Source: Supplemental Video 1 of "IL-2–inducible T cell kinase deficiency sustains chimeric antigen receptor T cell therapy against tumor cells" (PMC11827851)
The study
The authors make human T cells carrying a chimeric antigen receptor against CD19 (CD19-CAR-T cells), use Cas9 to delete the T cell kinase ITK, and compare them with control cells in culture and in mice.

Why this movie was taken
It is the control of a set of three: CAR-T cells given a nontargeting guide RNA (nt-KO), cultured with MEC1 cells, a CD19-expressing human chronic lymphocytic leukemia line, at two CAR-T cells per MEC1 cell. The other two movies show ITK-deleted CAR-T cells with MEC1, and MEC1 alone. CAR-T cells were sorted for GFP (green). Red is a caspase 3/7 reagent marking apoptotic cells; it does not by itself tell which cell type is dying. The legend does not say MEC1 cells carry a label. One Incucyte field, transmitted light plus fluorescence, 1.75 x 1.29 mm; scale bar 400 µm. The printed clock runs from 0 to 48 h, 98 frames, so about 30 min apart.

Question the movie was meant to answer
What happens to MEC1 cells over two days with control CAR-T cells, and is there apoptosis, when and where?

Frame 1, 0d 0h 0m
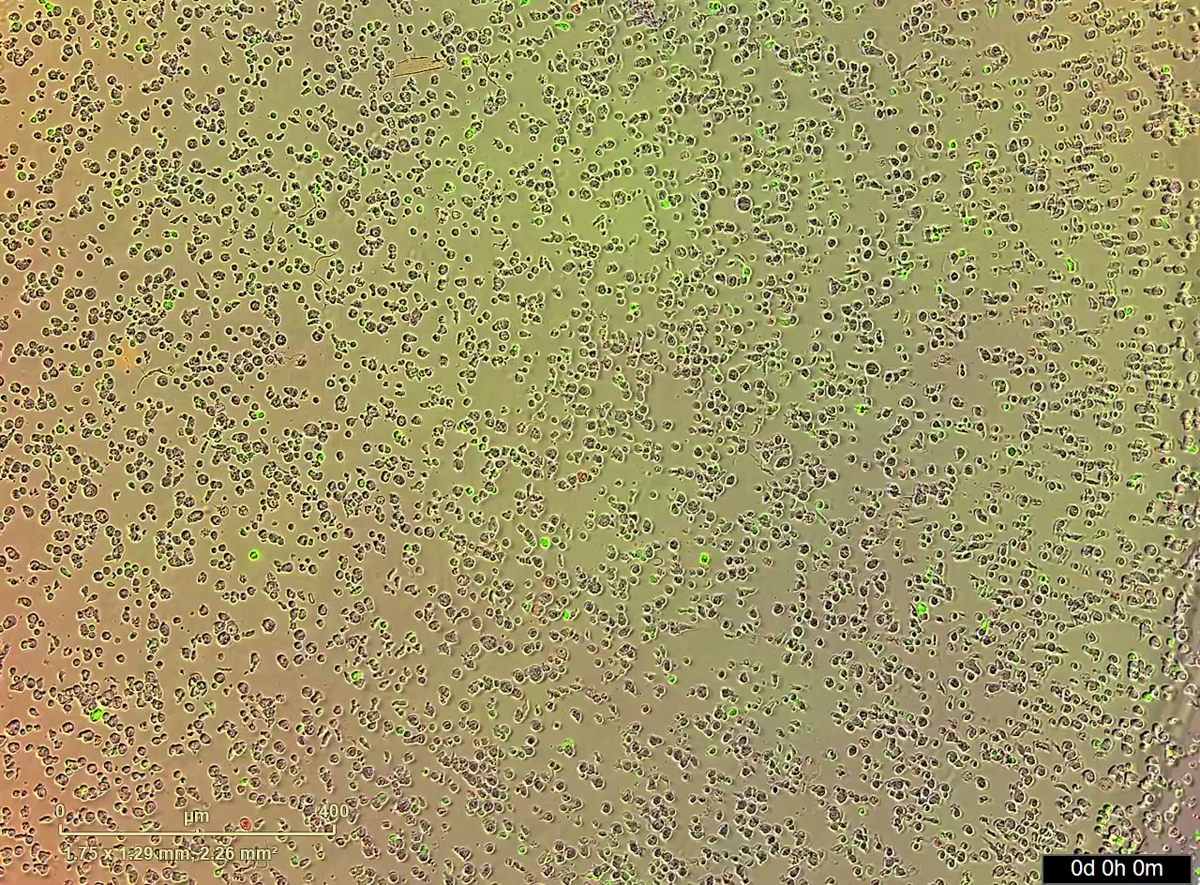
Two cell populations have just been put together: human T cells carrying a CAR against CD19, and MEC1 leukemic B cells that display CD19. From other work, CAR binding to CD19 triggers CD3ζ signalling through Lck and ZAP-70, with ITK amplifying it by activating PLCγ1 and so calcium entry. The T cell then releases perforin and granzymes, which can activate caspases 3 and 7. Fas ligand can too, though blocking it made little difference to CAR-T killing of another CD19+ B-cell line (PMC10837176). Activated T cells also secrete cytokines, clump and divide. ITK is intact here, so this culture sets the baseline against which ITK loss will be judged.

At time zero the encounter has barely begun. Cells lie across the whole field as singles, pairs and small loose groups. Their bodies range from small ones to about 14 µm, the larger ones matching MEC1 cultured alone. A few are elongated or teardrop-shaped, but MEC1 alone contains such cells too, so shape does not mark the T cells. Only a minority are clearly GFP-bright, fewer than the two-thirds expected at 2:1, so many CAR-T cells are probably too dim to distinguish over the uneven background, and a GFP-dim cell cannot be assumed to be MEC1. Caspase 3/7 signal marks only scattered cells, as in MEC1 alone, so these are probably dying from handling or culture rather than CAR killing.

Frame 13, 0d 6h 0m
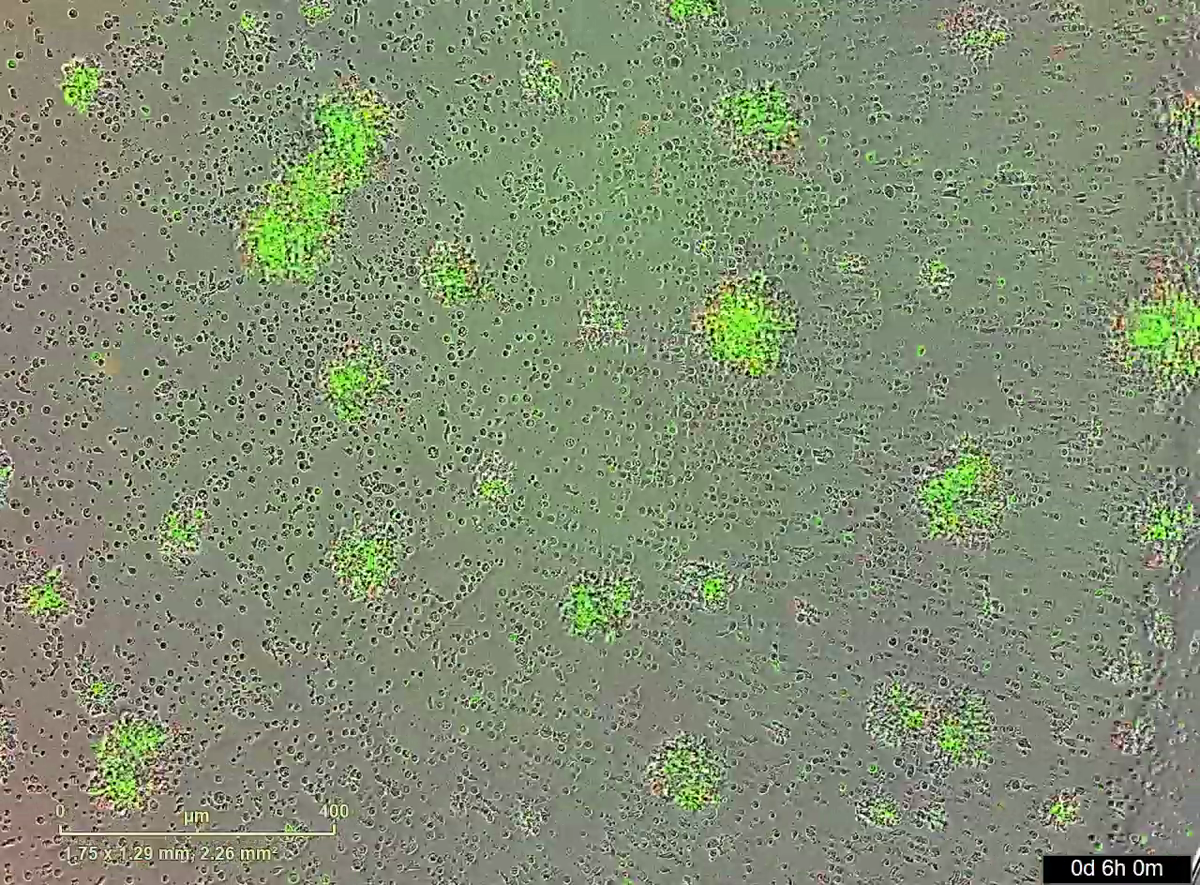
The CAR-T cells have probably engaged CD19 on MEC1, drawing both populations into multicellular clusters. Loose aggregates begin to appear by 1 h and are widespread by 2 h, far too fast for division, so cells must be gathering and adhering. MEC1 cultured alone shows only small loose groups until about 6–9 h, so the fast gathering depends on CAR-T cells. CAR-CD19 bonds could start it, with activated LFA-1 binding ICAM-1 strengthening it. From 3 to 6 h the clusters become fewer, larger and denser, and neighbours appear to merge.

The larger cells leave the free layer as this happens. Bodies at least 9 µm across fall from over half of the countable single cells at 0 h to about a fifth at 6 h, and those near 14 µm, the MEC1 size, become rare, although single small cells remain plentiful. MEC1 cells have probably gone into the clusters; enlarged T cells may have too, and shrinkage of dying cells would look similar.

GFP now concentrates in the clusters, placing CAR-T cells within them. Cell stacking explains part of the brightening; activation-driven GFP expression may add to it.

Caspase 3/7 signal becomes noticeable in some clusters from about 3–4 h and clearer by 5–6 h, easiest to see at their edges where GFP is sparse, with little among the dispersed cells and little in MEC1 alone at this age. Apoptosis following contact fits granzyme-mediated killing of MEC1, but some dying cells could be T cells.

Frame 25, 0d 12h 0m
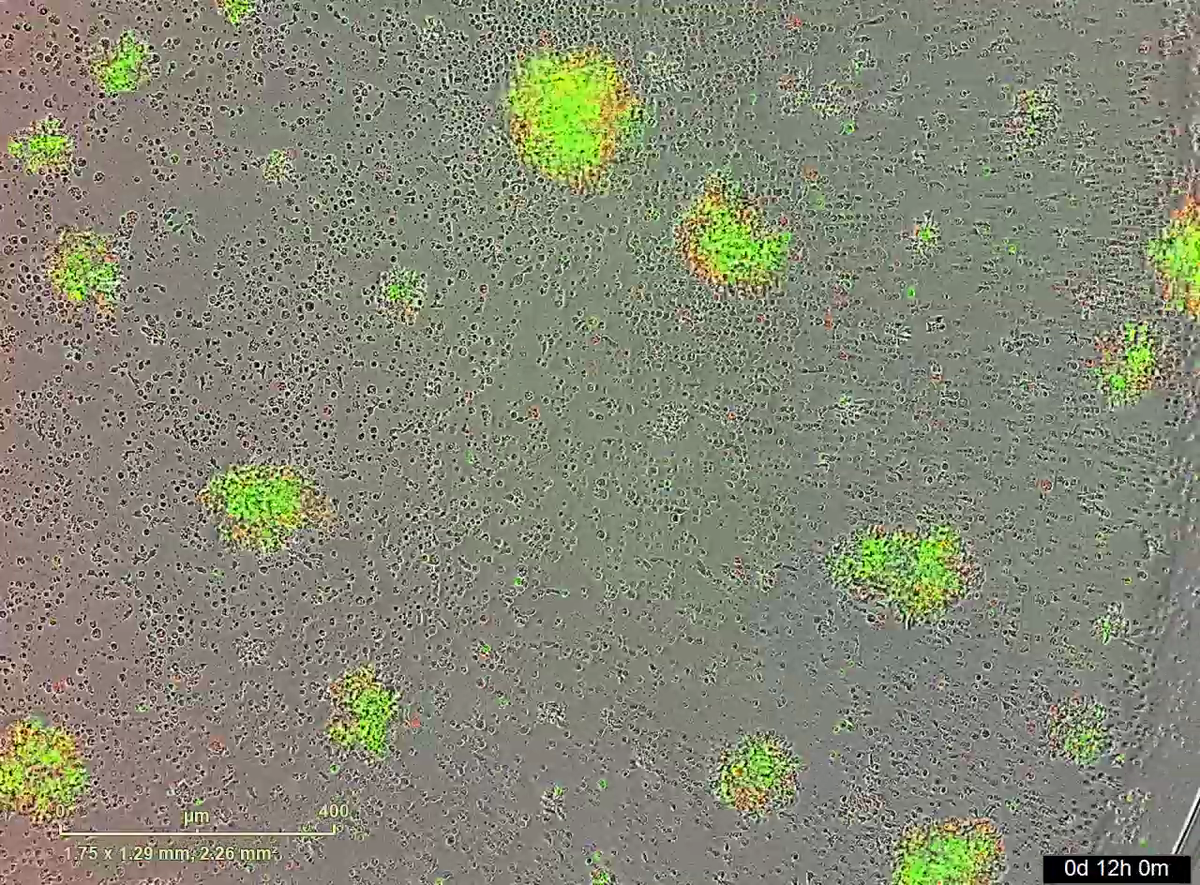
The clusters keep consolidating, and apoptosis within them is rising. The elongated aggregate, over 300 µm long at 6 h, rounds into a compact mass roughly 200 µm across by about 9 h. A neighbouring pair low in the field joins by 7 h, and another pair fuses between 11 and 12 h. Clusters move in different directions relative to the dispersed cells, so they are only loosely attached; fluid drift or collective crawling could bring them together. Part of the common up-and-down motion is displacement of the field. Adhesion, probably LFA-1 with CAR-CD19 contacts, would then round them up by maximising cell-cell contact.

Caspase 3/7 signal strengthens throughout the clusters: in the largest it more than doubles between 6 and 12 h and is at least as strong beneath the GFP-bright centre as at the edge. This fits killing of MEC1 held among CAR-T cells, but signal deep in a thick cluster sums stacked cells and may include dying CAR-T cells. Scattered caspase-positive cells also become more noticeable between clusters, perhaps shed after a lethal hit or killed in brief contacts.

The dispersed cells are abundant but now nearly all small: only about a tenth of countable single cells reach 9 µm, against nearly half in MEC1 alone. Their number therefore says little about surviving MEC1; they could be small T cells or shrunken, dying cells. MEC1-sized cells have not reappeared among them, but whether those inside clusters have died is unresolved.

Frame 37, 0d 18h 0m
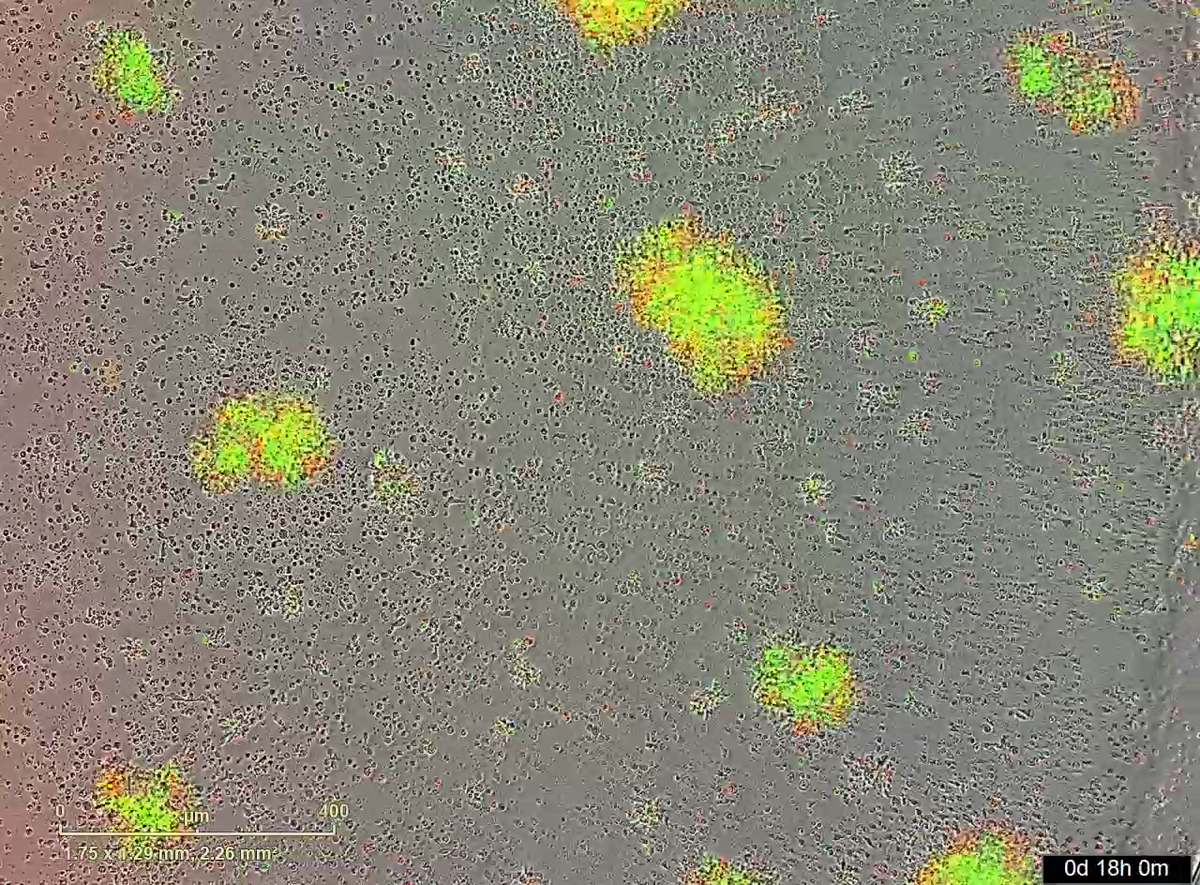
CAR-T/MEC1 clusters are still coarsening, mainly by fusion. The two large upper clusters approach by 13 h, touch by 14 h and share one outline by 15 h, yet remain an oval about 280 µm long at 18 h. A pair on the left joins around 17 h and is still two-lobed, while the two-lobed cluster at lower right rounds up by about 16 h. Merging probably needs cells to break and remake adhesions, so rounding takes hours. Other clusters cross the field edge, so fewer clusters does not mean cells were lost.

Caspase 3/7 signal is now strong through the whole of the large clusters, not only at their edges. The rim looks purely caspase-positive because GFP-bright cells are sparse there, which suggests an outer layer rich in dying, GFP-poor cells; deeper, caspase signal lies under bright GFP, where stacked cells cannot be separated. This is consistent with continued killing of MEC1 at all depths, or with some dying cells losing adhesion and being sorted outward. At the seam between the fusing upper clusters, GFP-poor caspase-positive cells are trapped, so some of those inside began at the rim.

Dispersed cells remain plentiful but small, and GFP-poor groups persist between clusters. MEC1 alone forms growing GFP-free clusters at this age, so such groups may hold MEC1, but here they stay small.

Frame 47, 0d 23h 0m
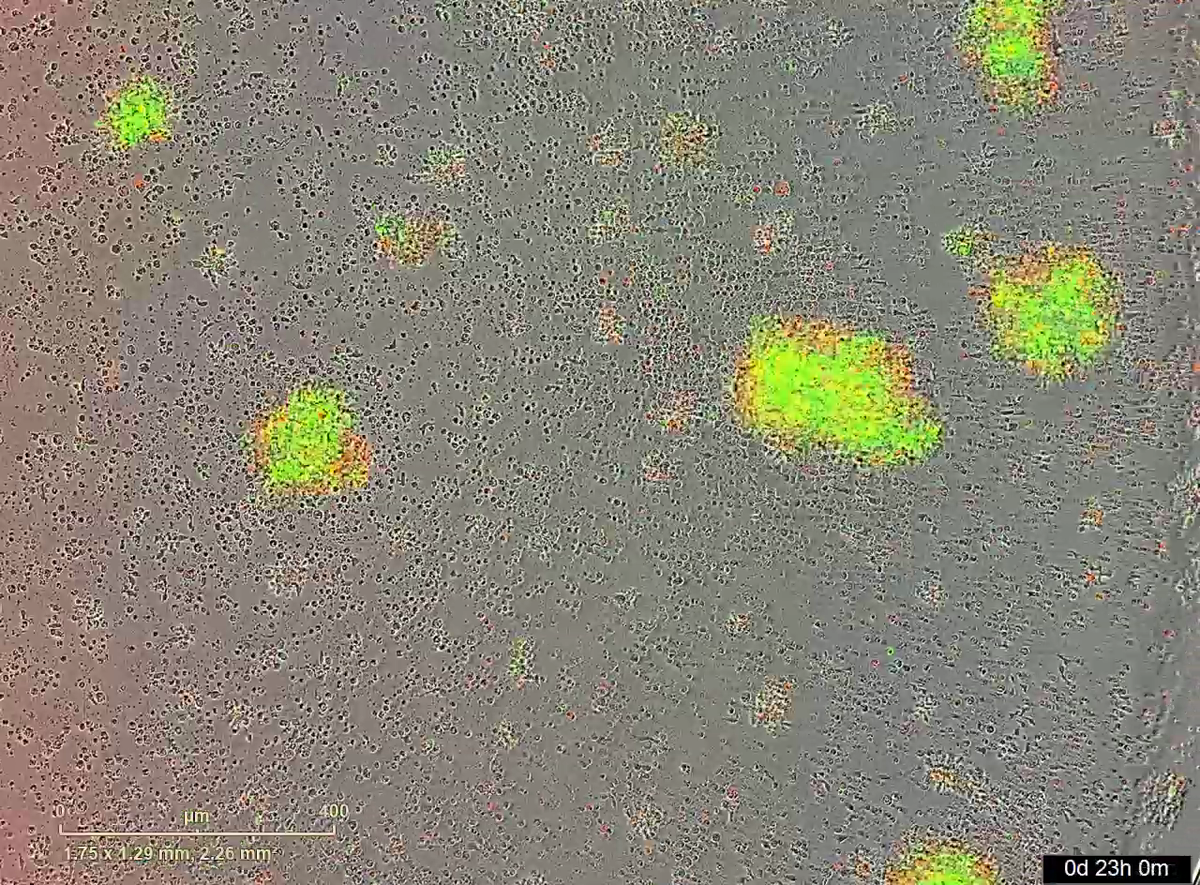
CAR-T/MEC1 clusters are still travelling and fusing, and small ones coalesce quickly. The lower-right cluster moves about 350 µm toward the large central one, covering about 130 µm between 19 and 19.5 h. It makes contact by 21 h, is still pinched at 22 h, and shares one outline by 23 h with a GFP-rich tip. That pace is within reach of crawling T cells, but other clusters shift in different directions and cross the field edge, so drift remains possible. The two-lobed pair on the left rounds up by 19.5 h, which refines my earlier remark: rounding takes hours mainly for large masses, as expected if adhesion drives cells to rearrange like a viscous drop.

GFP-poor, caspase 3/7-positive cells again mark the junction of the fusing pair, supporting trapped outer cells as one source of inward signal. Within the clusters caspase signal is about as strong as at 18 h, so it has reached a plateau. Several small, GFP-poor groups now also contain caspase-positive cells, suggesting that death is becoming more noticeable outside the large clusters, through local killing, shed dying cells or MEC1 that cluster and die unaided. Dispersed cells remain abundant but small, so MEC1 clearance is neither shown nor contradicted by them.

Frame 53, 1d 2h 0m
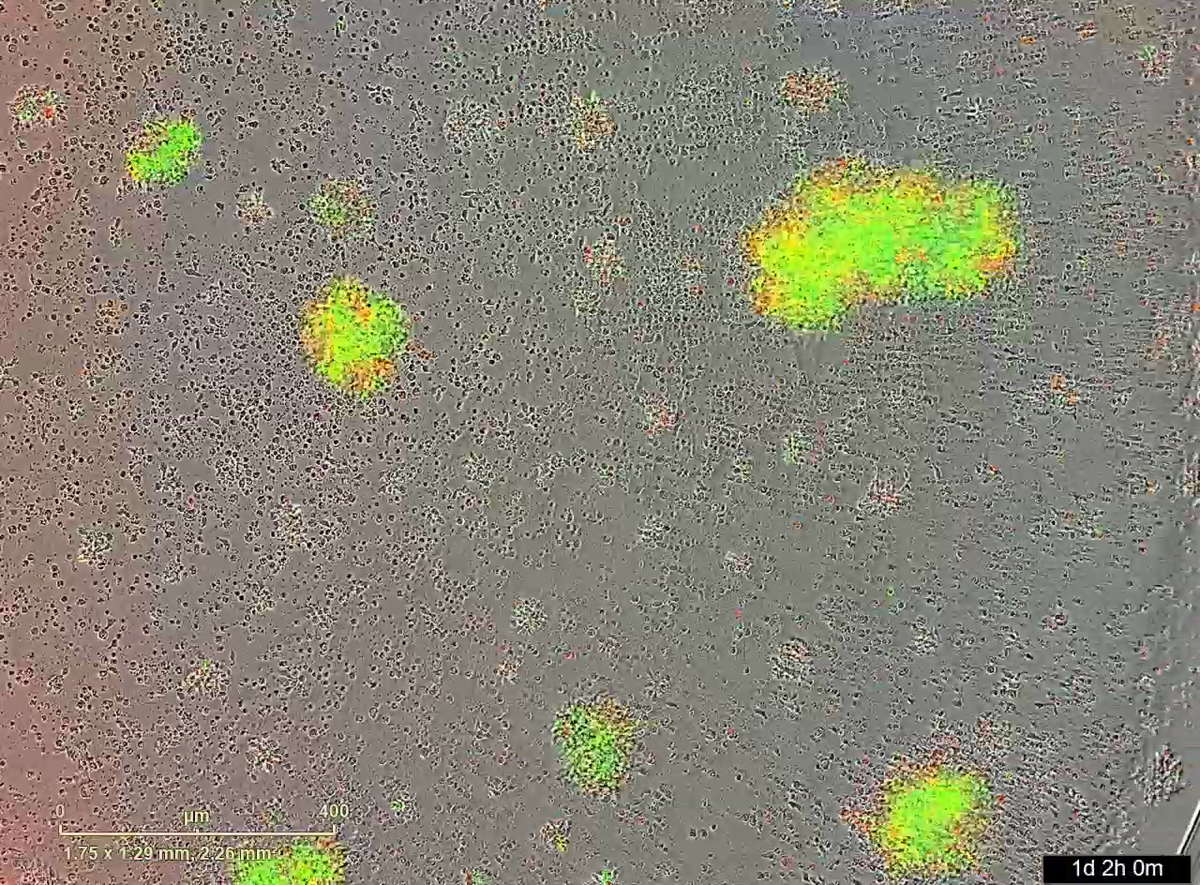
The CAR-T/MEC1 clusters now assemble into the largest mass yet, and CAR-T cells stay bound together while apoptosis continues in them. The right-hand cluster takes in its small GFP-positive satellite by about 23.5 h and rounds up by 24 h. Meanwhile the large central cluster swings its long axis and closes in. The two touch by 25.5 h and share one outline about 400 µm long at 26 h, not yet rounded, as expected for a slow-relaxing adhesive aggregate.

Between 25.5 and 26 h all clusters jump the same way and new ones enter at the lower edge, but the dispersed cells jump with them by about 95 µm, so this is displacement of the field. Relative to those cells the left cluster barely moves and the new mass shifts by about 80 µm.

Caspase 3/7 signal persists through the large clusters, most visible in patchy GFP-poor rims, and in several GFP-poor groups. The small upper-left cluster is GFP-rich with little caspase signal, so death is uneven; perhaps it holds fewer targets. Dispersed cells remain abundant and small, and their identity is unresolved.

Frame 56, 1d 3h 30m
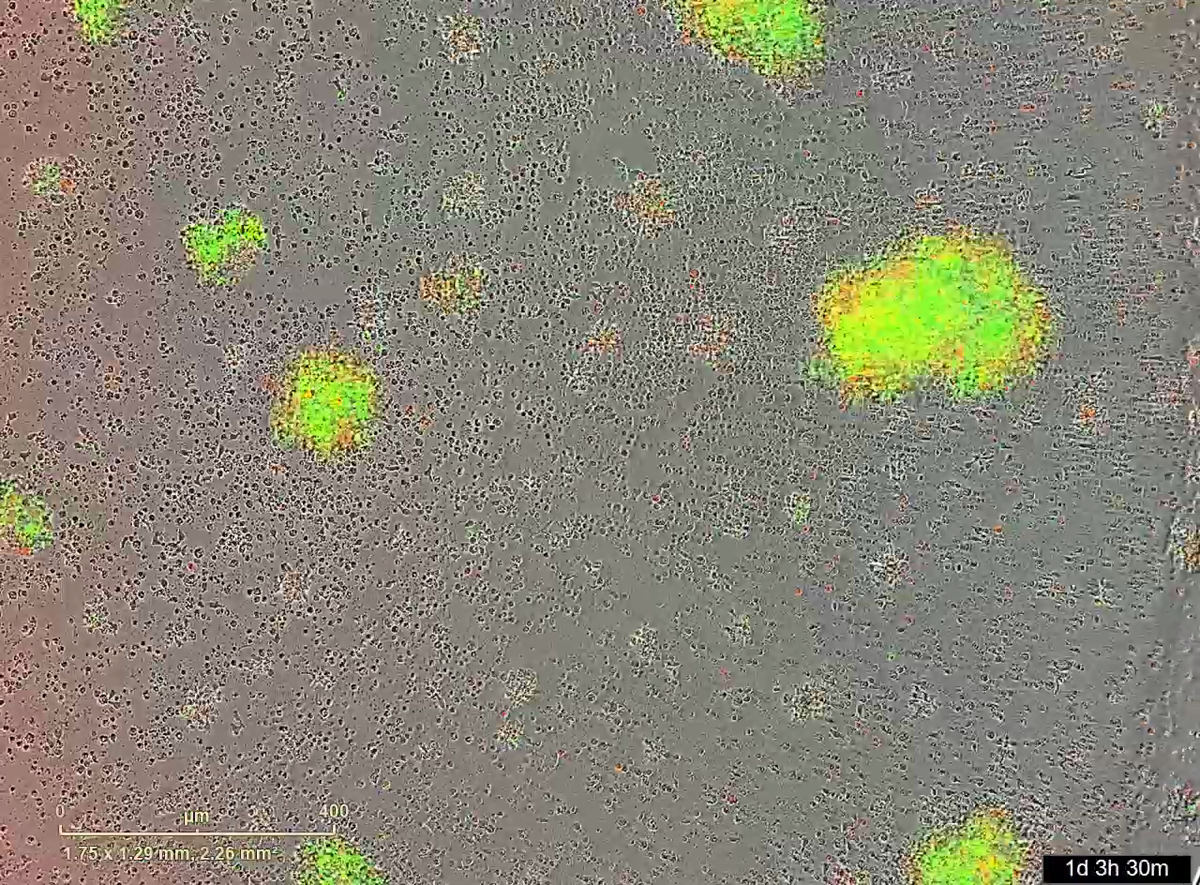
The newly fused CAR-T/MEC1 mass is pulling itself compact, as expected if cells keep trading contacts to reduce exposed surface. It bends into a kidney shape by 26.5 h, becomes a tilted oval by 27 h, and shortens from over 400 to about 350 µm by 27.5 h, though a notch in its lower border shows that rounding is incomplete. Actomyosin contraction by activated T cells may assist adhesion, but tilting could also alter its outline.

All the clusters shift down, up and down again together with the dispersed cells, by about 90 µm each time, so this shared motion is field displacement and carries no biology. Relative movements remain: the small GFP-rich upper-left cluster moves toward the centre as its larger neighbour moves slightly away.

Caspase 3/7 signal stays high within the mass and patchy at rims and in small GFP-poor groups, with no clear surge. Apoptosis continues, but its victims are not resolved, and the plentiful dispersed cells are too small, compared with MEC1 alone, to be read as surviving MEC1.

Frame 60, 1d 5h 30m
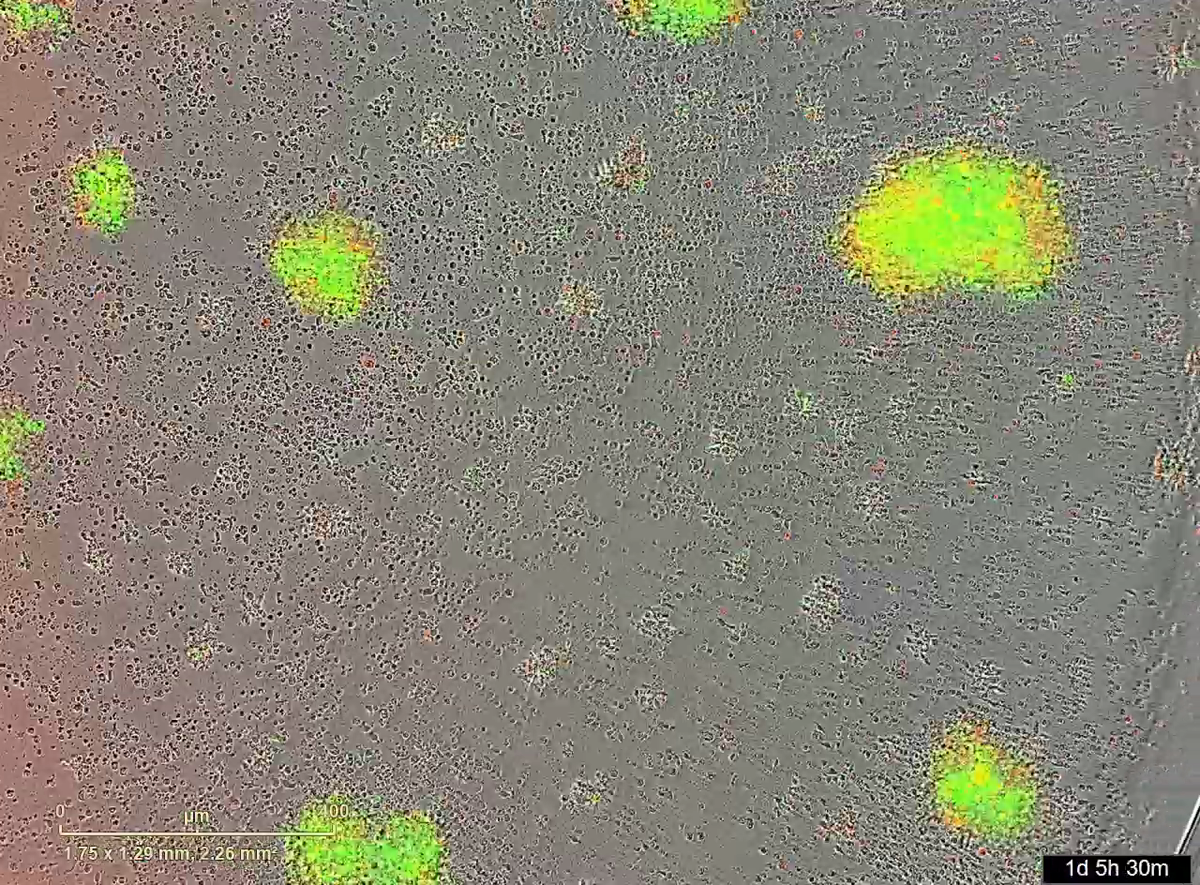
A large CAR-T/MEC1 cluster appears to be gathering dying cells from outside. A GFP-poor, caspase-positive group closes on the left-of-centre cluster from about 250 to 135 µm by 28.5 h. It is no longer separate at 29 h, when the cluster's rim on that side is broader and more caspase-positive. If this is capture, some rim apoptosis began elsewhere and need not report killing where it is seen. Adhesion between surviving cells probably makes the join.

Proximity does not guarantee fusion: the small GFP-rich cluster comes within about 190 µm of the same neighbour at 28 h, then swings away to about 345 µm while rounding up. The largest mass bends and straightens but stays about 350 µm long and notched, so its compaction has paused.

Caspase 3/7 signal within the clusters holds its level without a surge. Dispersed cells remain plentiful but small; MEC1 clearance is not directly shown.

